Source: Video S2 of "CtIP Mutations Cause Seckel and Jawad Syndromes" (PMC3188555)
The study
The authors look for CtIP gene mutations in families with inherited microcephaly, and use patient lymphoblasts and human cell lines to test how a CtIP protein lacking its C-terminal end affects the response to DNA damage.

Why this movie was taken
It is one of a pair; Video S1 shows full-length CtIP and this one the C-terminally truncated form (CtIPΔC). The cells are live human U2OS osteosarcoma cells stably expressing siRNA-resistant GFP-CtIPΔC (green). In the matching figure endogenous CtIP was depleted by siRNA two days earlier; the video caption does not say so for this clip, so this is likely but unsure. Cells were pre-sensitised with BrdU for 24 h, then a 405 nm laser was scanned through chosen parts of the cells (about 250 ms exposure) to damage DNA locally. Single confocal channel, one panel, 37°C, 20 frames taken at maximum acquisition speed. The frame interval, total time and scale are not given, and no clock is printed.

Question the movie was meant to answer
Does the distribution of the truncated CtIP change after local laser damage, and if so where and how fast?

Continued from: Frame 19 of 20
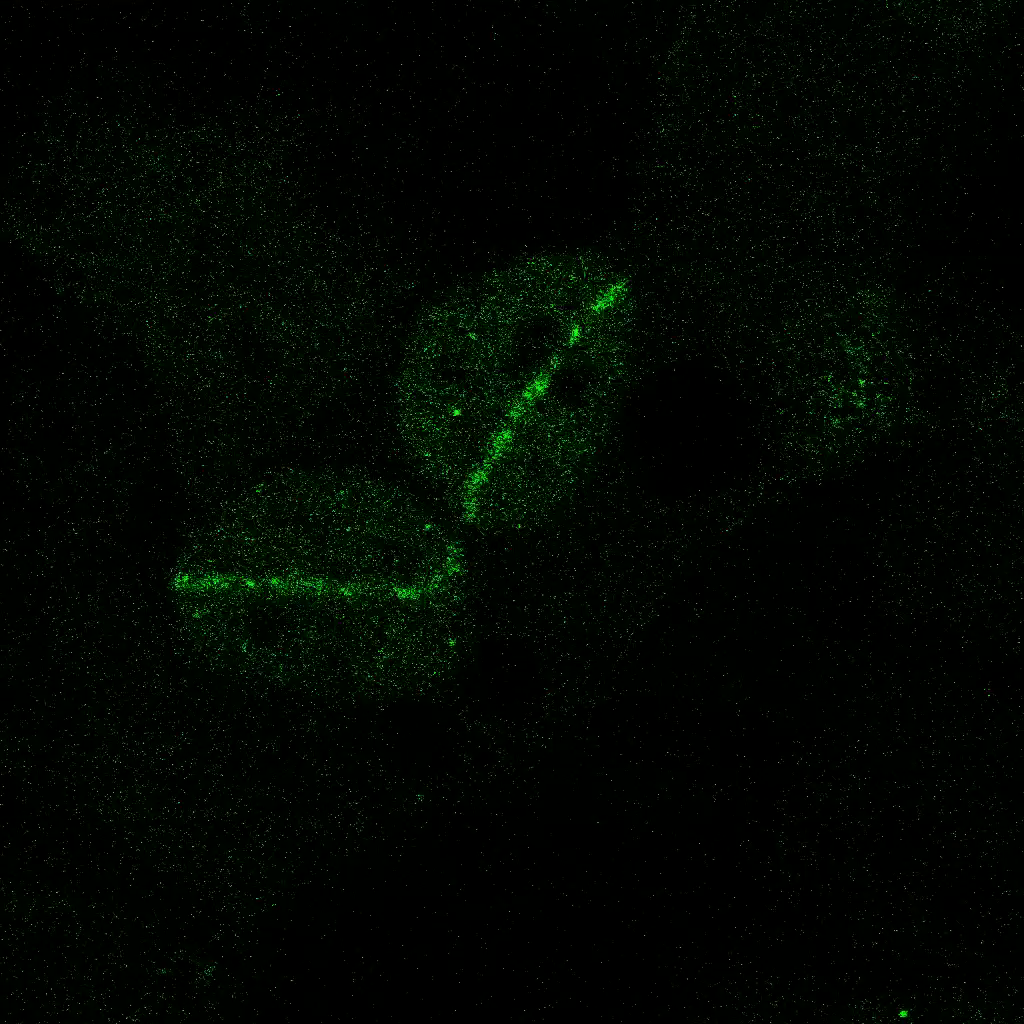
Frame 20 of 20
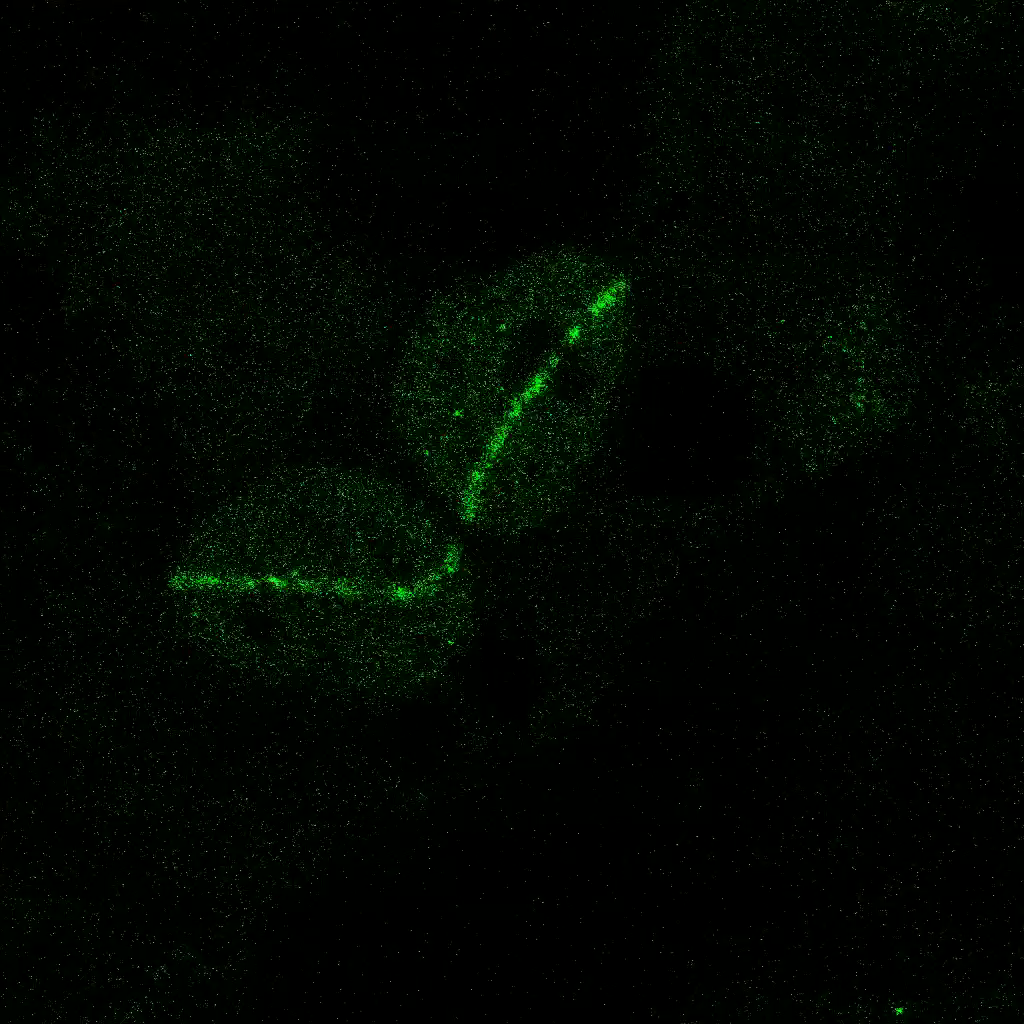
GFP-CtIPΔC ends the movie still concentrated on the damaged chromatin in both nuclei. The upper line is clearly crisper and brighter than at frame 19 and the lower one slightly brighter, though its gap is little changed. Foci away from the lines weaken or vanish, and a probable nucleolus in the lower nucleus becomes clearer, so the optical section has probably moved part of the way back toward the plane of densest damage rather than a new wave of loading having begun. This partial return supports reading the dimming at frames 12-13 mainly as defocus, not release.

Over the whole clip, the truncated protein appears at lesions by frame 3, builds up until about frames 8-10 and then stays confined to the laser path, with no spread beyond what defocus would give. The lines end roughly a fifth to a quarter below their peak; the nucleoplasm falls by about 15% over the same frames, so bleaching and defocus could account for most of this, and modest release cannot be excluded. Reaching and staying at damage therefore do not seem to require the C-terminal end on this molecule, although full-length partners could help. If resection does need that end, the defect probably lies after recruitment, in activating MRE11 or in CDK/ATM-dependent control. Showing that would take RPA or single-stranded DNA.

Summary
CtIP works with MRE11-RAD50-NBS1 to start resecting broken DNA ends for homologous recombination. From other work, its C-terminal end is needed for resection (PMC10706839), so this movie tests whether a protein lacking that end still reaches damage.

At frame 1, GFP-CtIPΔC fills the nucleoplasm of two cells and is excluded from probable nucleoli. A dim track crosses each nucleus, deep in the upper and shallower in the lower, so the laser has probably just fired; by frame 2 mobile protein has diffused in and levelled both tracks. A line of GFP-CtIPΔC then rises along the middle of each track at frame 3, strengthens through about frames 8-10 and changes little by frame 11. The nucleoplasm dims meanwhile, but neither nucleus as a whole loses signal up to frame 9, so redistribution into the line probably outweighs bleaching during loading.

The protein then stays held in beaded lines to frame 20, about a fifth to a quarter weaker than at their peak. Focus drift explains much of the fluctuation, and bleaching or modest release remains possible.

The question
Yes: the truncated CtIP moves from a diffuse nucleoplasmic distribution to lines on damaged chromatin in both targeted nuclei. The movie answers "whether" and "where" clearly: compare frames 1-2 with frames 3-5 and 11. The lines coincide with the tracks bleached at frame 1, and retention lasts to frame 20.

"How fast" is only partly answered. Accumulation is visible by frame 3 and near maximal by about frames 8-10, but without a frame interval or a pre-laser image this cannot become seconds. In the companion clip, full-length CtIP also starts with dim tracks and forms lines at frames 3-4 in its two clearest nuclei, so onset looks similar if the frame intervals match. Later build-up cannot be ranked, because both clips drift in focus and nuclei in the full-length clip differ widely. Two cells cannot establish typical behaviour, residual full-length CtIP could assist, and resection is not tested here.

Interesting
1. GFP-CtIPΔC refills the bleached track before it accumulates there, and full-length CtIP does the same in its clip. Binding may therefore wait for a slower step than diffusion, such as MRN loading or ATM signalling; in other work CtIP recruitment depends on NBS1 and ATM (PMC3585124). Confidence is moderate for the order and low for the cause. Timed imaging with pre-laser frames, with ATM inhibition or NBS1 depletion, would test it.

2. The lines stay close to the laser path and beaded, breaking at probable nucleoli. CtIPΔC may bind near break ends without spreading far along chromatin, with beads reflecting chromatin or break density. In other work, losing H2AX reduces CtIP recruitment to laser damage (PMC3585124), so some may sit on flanking chromatin too close to resolve. Confidence is high for the pattern and low for the cause. Co-imaging MDC1, a DNA stain and a nucleolar marker, with super-resolution, would help.

3. Both targeted nuclei recruit CtIPΔC. The missing end carries a conserved CDK site, so that site seems unnecessary for recruitment, but other CDK sites lie in the middle of CtIP, so this does not show independence from cell-cycle phase. In other work, a mutant of those central sites was also recruited normally at first (PMC3585124). Confidence is low: both cells could be in the same phase. A PCNA or FUCCI marker across many cells, compared with full-length CtIP, would test it.

